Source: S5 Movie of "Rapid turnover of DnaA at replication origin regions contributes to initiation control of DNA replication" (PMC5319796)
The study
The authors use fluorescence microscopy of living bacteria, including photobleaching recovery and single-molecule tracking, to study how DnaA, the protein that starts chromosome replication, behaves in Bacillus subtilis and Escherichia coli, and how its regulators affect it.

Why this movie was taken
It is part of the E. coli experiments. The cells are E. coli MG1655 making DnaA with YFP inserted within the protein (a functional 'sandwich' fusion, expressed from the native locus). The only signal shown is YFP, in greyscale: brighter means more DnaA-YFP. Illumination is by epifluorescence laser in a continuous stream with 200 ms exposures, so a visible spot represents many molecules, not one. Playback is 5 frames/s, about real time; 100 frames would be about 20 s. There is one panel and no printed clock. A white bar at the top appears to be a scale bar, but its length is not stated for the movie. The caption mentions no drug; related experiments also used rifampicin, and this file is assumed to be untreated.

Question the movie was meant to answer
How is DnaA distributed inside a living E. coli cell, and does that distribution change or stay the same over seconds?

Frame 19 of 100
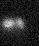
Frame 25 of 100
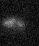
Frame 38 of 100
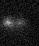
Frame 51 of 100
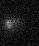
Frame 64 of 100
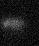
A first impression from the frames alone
DnaA repeatedly empties from and refills one fixed site. Seen: a compact DnaA-YFP patch re-forms at nearly the same place along the cell (for example frames 20, 37-38, 46, 60, 63, 74, 83), with diffuse or opposite-half phases between (29, 43, 64-71). In the summary's measurement this half's densest point stayed within about 8% of cell length of one place in about 83% of frames, against 20-35% for random scatter. Established: DnaA binds clustered DnaA boxes at oriC and other loci such as datA, and origin position hardly changes over seconds. Inference: the address persists while its occupants turn over in about a second or less, so the site would be a rapid-exchange binding hub and not a stable initiator assembly. A dense nucleoid lobe would give a similar pattern.

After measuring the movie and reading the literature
DnaA keeps returning to one spot
In one E. coli cell the replication-starting protein DnaA repeatedly gathers at and leaves one small spot; random coming and going of a few molecules could explain much of this, blinking of the fluorescent tag is not excluded, and the source paper already describes such rapid turnover.

Nothing available can test the cause: there is no oriC or datA label, no blinking control, no local bleach and no inert protein. What follows is one site in one cell, with one supporting cell.

Seen. The replication initiator DnaA gathers repeatedly at one small place. The mean of the unsaturated frames is a smooth body plus one spot about as narrow as single-molecule spots in S6. Its excess is clear in 88% of 72 frames, against 8-25% at control positions. The brightest point of that half lies near it in 84% of 70 frames; no-site simulations never exceeded 56%. Two details change the first reader's account: frame 43 is intermediate, and in frames 83-90 the patch slides toward mid-cell, after which the site stays empty to the end.

Inferred. A permanent spot with photon noise empties too rarely. A few molecules binding independently for about a quarter of a second, the paper's residence time, reproduce the number of empty episodes (6.6 simulated, 7 observed), their length (2.9 and 3 frames) and the fluctuation size (33 and 32). Brightness was guessed and occupancy set to the data. Several measurements disagree: the final empty run is longer than the model gives; site brightness stays level while total signal falls by two fifths; and the model underpredicts left-right anticorrelation (-0.32 vs -0.69) and half-cell spread. Independent exchange is thus the leading account, not an established one.

In S6, two of two long stops found lay less than one pixel apart, lasting about 0.6 and 0.9 s and separated by 1.6 s. They look like single molecules, but one bound molecule that blinked would look the same; eYFP has long dark states. Blinking is the main rival in both cells. A nucleoid lobe is unlikely given the width, though no DNA stain was imaged. 'Hub' is a reasonable word for the data, not a result.

Known. The source paper covers most of this. Fig 9A appears to be this cell and plots this area against time, and the text argues for rapid turnover at origins against a stable assembly. Later tracking agrees that DnaA binding is brief and suggests stronger binding at certain loci. The authors also propose coordinated oscillation. Site excess is unrelated to the mirror position (-0.02), and normalising deepens the anticorrelation from -0.38 to -0.74, but the remaining cell-wide anticorrelation exceeds my null, so oscillation is not refuted. What is left as new is position statistics for one address: a caution, not a discovery.

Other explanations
1. eYFP blinking or dark-state recovery of molecules that stay bound (about 0.25). FOR: eYFP has long OFF states and blinked for over 100 s on DNA origami; the level amplitude during bulk bleaching suits it; one blinking molecule could give both S6 events, 1.6 s apart. AGAINST: the patch moves away at 83-90; the bulk, which blinks too, does bleach. Not excluded.

2. Coordinated oscillation between halves, the authors' reading (about 0.12 as cause of the site's emptying). FOR: anticorrelation of the two areas without normalising is -0.38, and normalised (-0.69) exceeds my diffusion model. AGAINST: normalising inflates it (-0.74 vs -0.38, frames 19-90), and site excess is unrelated to mirror-site excess (-0.02). Not refuted.

3. Mobile cluster with a preferred place (about 0.06). FOR: frames 83-90 and the long empty run after. AGAINST: tight position in 43 strong frames.

4. Dense nucleoid lobe or projection (about 0.05). FOR: DnaA follows the nucleoid. AGAINST: spot as narrow as a single molecule; a static lobe behaves like the rejected constant spot. No DNA stain to test it.

5. Free diffusion with no site (about 0.02). AGAINST: recurrence 0.84 vs highest run 0.56; mean excess 56 vs at most 11.

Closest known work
Nearest opened: PMC5319796 (source): same cell, same patch, rapid turnover at origin regions instead of a stable assembly. Left as new: only the position statistics of one one-sided address and a no-coordination simulation, in one cell, with one supporting cell.

PMC12371093 (opened in part): E. coli DnaA tracking, mean bound time 16 ms, 55-75% bound, boxes enriched near oriC; mioC and oriC said to mediate more stable binding. Same: brief binding with stronger loci. Differs: no repeat visits to one address in one cell in the passages read. Its 16 ms is far shorter than S6's 0.6-0.9 s stops.

PMC11765206 (opened in part): DnaA-eGFP follows the nucleoid; no distinct foci in their imaging, which is against a general focus; cites the 5 s oscillation as of unknown nature.

Nozaki 2009 (not opened; cited): foci at oriC or datA.

PMC4571581 and PMC7536177 (opened in part): blinking and false clusters; they support rival 1, neither concerns DnaA.

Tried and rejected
Saturation: spot persists in unsaturated frames. Drift: x edges stable. No site, and constant site: simulated, neither fits. Brighter molecules (600 units): SD 44 vs 32. Second fixed address in the other half: not found. S6: the plateau search found only the two events also visible by eye, at one place; mid-cell and mirror positions show strong excess in 8-9% of frames vs 38% at the site. S6 was decoded at every second frame. S3, S4 too short; S1, S2 (B. subtilis) not opened. Simulations rest on a fitted body and guessed brightness and 40% constant background, so agreement is not proof.

